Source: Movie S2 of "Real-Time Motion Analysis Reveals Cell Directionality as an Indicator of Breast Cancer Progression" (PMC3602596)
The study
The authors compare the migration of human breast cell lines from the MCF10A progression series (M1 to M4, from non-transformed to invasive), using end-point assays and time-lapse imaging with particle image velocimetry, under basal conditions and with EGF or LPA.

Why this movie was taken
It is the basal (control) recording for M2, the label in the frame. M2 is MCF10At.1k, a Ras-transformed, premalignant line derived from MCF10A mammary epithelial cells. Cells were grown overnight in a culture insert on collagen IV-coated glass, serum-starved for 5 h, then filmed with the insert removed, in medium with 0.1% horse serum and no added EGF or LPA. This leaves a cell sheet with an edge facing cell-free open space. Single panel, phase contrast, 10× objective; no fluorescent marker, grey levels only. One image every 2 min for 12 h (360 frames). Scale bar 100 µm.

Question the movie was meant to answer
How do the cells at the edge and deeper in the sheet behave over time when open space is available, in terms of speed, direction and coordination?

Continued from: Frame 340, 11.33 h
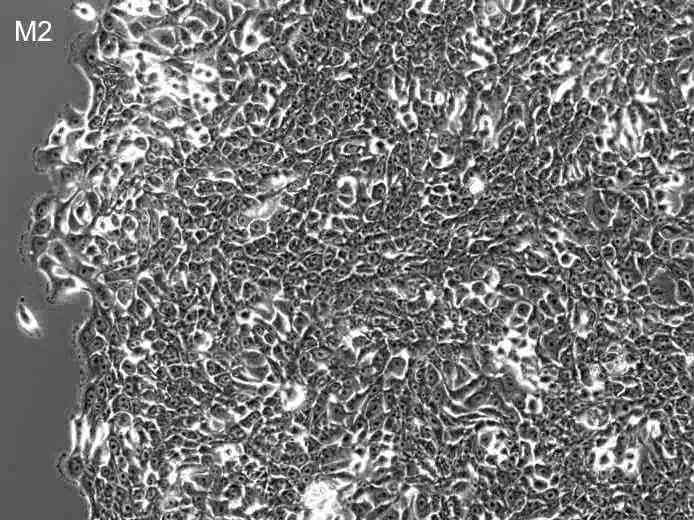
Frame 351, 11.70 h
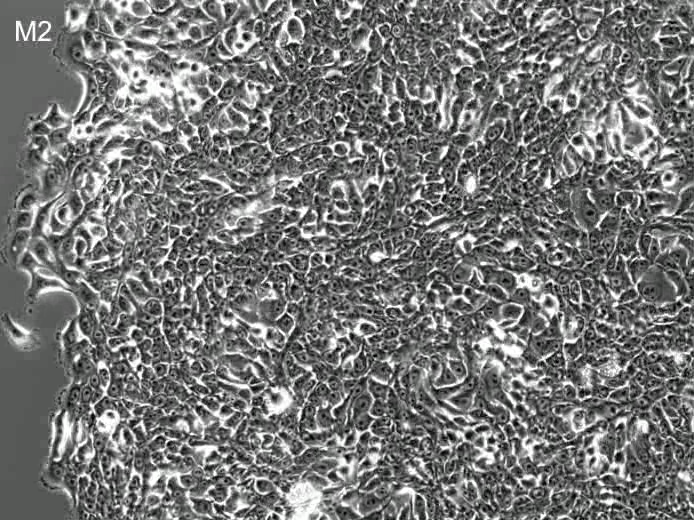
The sheet is closing in on its escaped leader because the lone cell has changed direction rather than stopped. The margin advances a little under one cell diameter. The freed cell moves about half as far outward but farther along the margin, so its overall speed, roughly 60-75 µm/h, is close to that of the margin. It curves from a spindle into a crescent with a broad ruffled side, so it still crawls on collagen but lacks the outward guidance that neighbours seem to give. The gap narrows by about a third without contact. The arc where it broke away remains smooth and concave, as expected under edge tension.

Outward speed falls off toward the rear: the region of the deep phase-bright cluster covers roughly four fifths of the margin's distance and cells much farther back about 70%, all in the same direction.

The lower spindle group stays attached and partly dims, while a follower behind it becomes a doublet by about 11.66 h. A doublet at the base of the upper protrusion suggests another division. The compact cell at the upper margin rounds again near 11.6 h, then spreads against the sheet without daughters. Deep in the sheet, neighbouring cells brighten together around a paler patch after 11.57 h, probably strained or retracting, with no clear bare gap.

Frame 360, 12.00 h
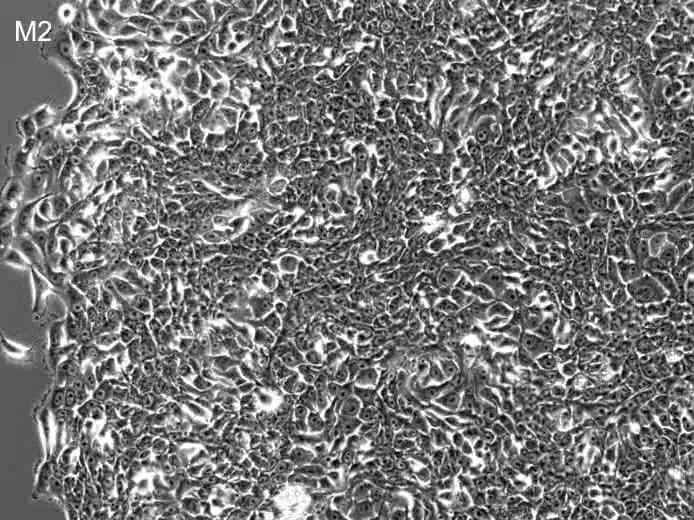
At the end of the recording the sheet still migrates as one connected body, and its escaped leader has come close without being recaptured. The margin advances just under one cell diameter. The lone crescent-shaped cell slides mainly along the margin; its front has reached the edge of the view, so its outward progress cannot be judged. From about 11.77 h it extends a thin process back toward the sheet, within roughly 5 µm of it by 11.90-11.97 h, then withdraws it in the last frame. The cell thus still protrudes actively, but its polarity seems poorly fixed.

The wound-like arc where it broke away begins to close. An edge cell above it stretches into a spindle across the mouth, ruffles extend from the lower flank, and the base moves forward, leaving a small smooth bay. Crawling from both flanks therefore contributes to repair; edge tension may help.

The region of the deep cluster moves at over four fifths of the margin's earlier speed, and large cells far to the rear at about 70%. Bright patches deep in the sheet partly disperse without a gap, which favours strain followed by re-spreading. The upper-margin cell that had spread against the sheet rounds up again within the last few minutes, which suggests unstable grip more than mitosis.

Overall, M2 cells sustained collective migration without added EGF or LPA, with occasional local detachment rather than dispersal.

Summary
The M2 sheet moves as a mechanically connected epithelium. At first (0-1.5 h) cells 100-200 µm behind most of the margin moved outward faster than the edge, and near-edge cells slid toward its lagging lower end as fast as they moved outward. By 3 h edge and interior moved together, and the front then advanced at about 70-80 µm/h until about 10.4 h, slowing to about 60-65 µm/h. In total the margin moved roughly 700-800 µm in 12 h, averaging about 65 µm/h. Edge cells extend lamellipodia and probably pull on collagen, but pulling does not explain the start by itself.

From about 8 h, cohesion weakened locally. One leader pulled away at 8.26-8.32 h and was rejoined by 8.69 h; another broke away by 11.16 h and stayed separate. An apparent internal opening (9.83-10.13 h), in which cells probably divided, mostly closed by 10.40 h. Divisions at the edge and deeper did not stop the advance. Ras signalling plausibly sustains this movement, but the movie does not test it.

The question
Largely answered for this recording. After about 2 h, cells at all measured depths moved in nearly the same outward direction, including 700 µm or more from the edge once they were in view, so directional coordination did not decline rearward. Speed did: far-rear cells moved at about 70% of the margin's rate late on. A bright cluster behind the lower edge covered about 80% of the front's distance up to 6.95 h and 80-100% in most later intervals, its distance growing from about 280 µm (3.3 h) to 360 µm (6.95 h) and about 400 µm (12 h). Leaders fluctuated more than followers, and the lone cell kept a speed near the margin's but lost outward direction. In the matching control recordings, M1 fronts moved at only about 20 µm/h and M4 at about 25 µm/h, with slower, less aligned interiors, and neither showed the early interior flow. One recording per line cannot separate pulling from crawling, or test EGF and LPA.

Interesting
1. *Movement may start inside the sheet.* Interior cells outran the edge in the first 1.5 h, whereas in other epithelia motility usually spreads backward from the free edge (PMC7235313). Release of crowding pressure or motion already present could explain it. Confidence: high for the sequence, low for the cause. Test: film before insert removal, vary density, and use traction microscopy.

2. *Mitotic rounding may weaken contacts.* At 8.06-8.32 h a leader pulled away as its follower rounded and then divided; at 9.7-10.1 h an internal patch opened around cells that became doublets. Oncogenic Ras breaks mitotic retraction fibres in MCF10A cells (PMC7614879). Recoil of non-dividing neighbours could also contribute. Confidence: moderate for division, low for causation (two cases). Test: image H2B, E-cadherin and myosin, and compare openings with mitosis blocked.

3. *The front roughens with little slowing.* Deep arcs, pointed leaders and detachments became prominent after about 7.8 h, while the advance later fell by only about a fifth, and interior cells slowed too. Margin speed may thus depend little on individual leaders. Confidence: moderate; phototoxicity or medium changes could contribute. Test: ablate leaders and measure follower speed, and repeat with less light.

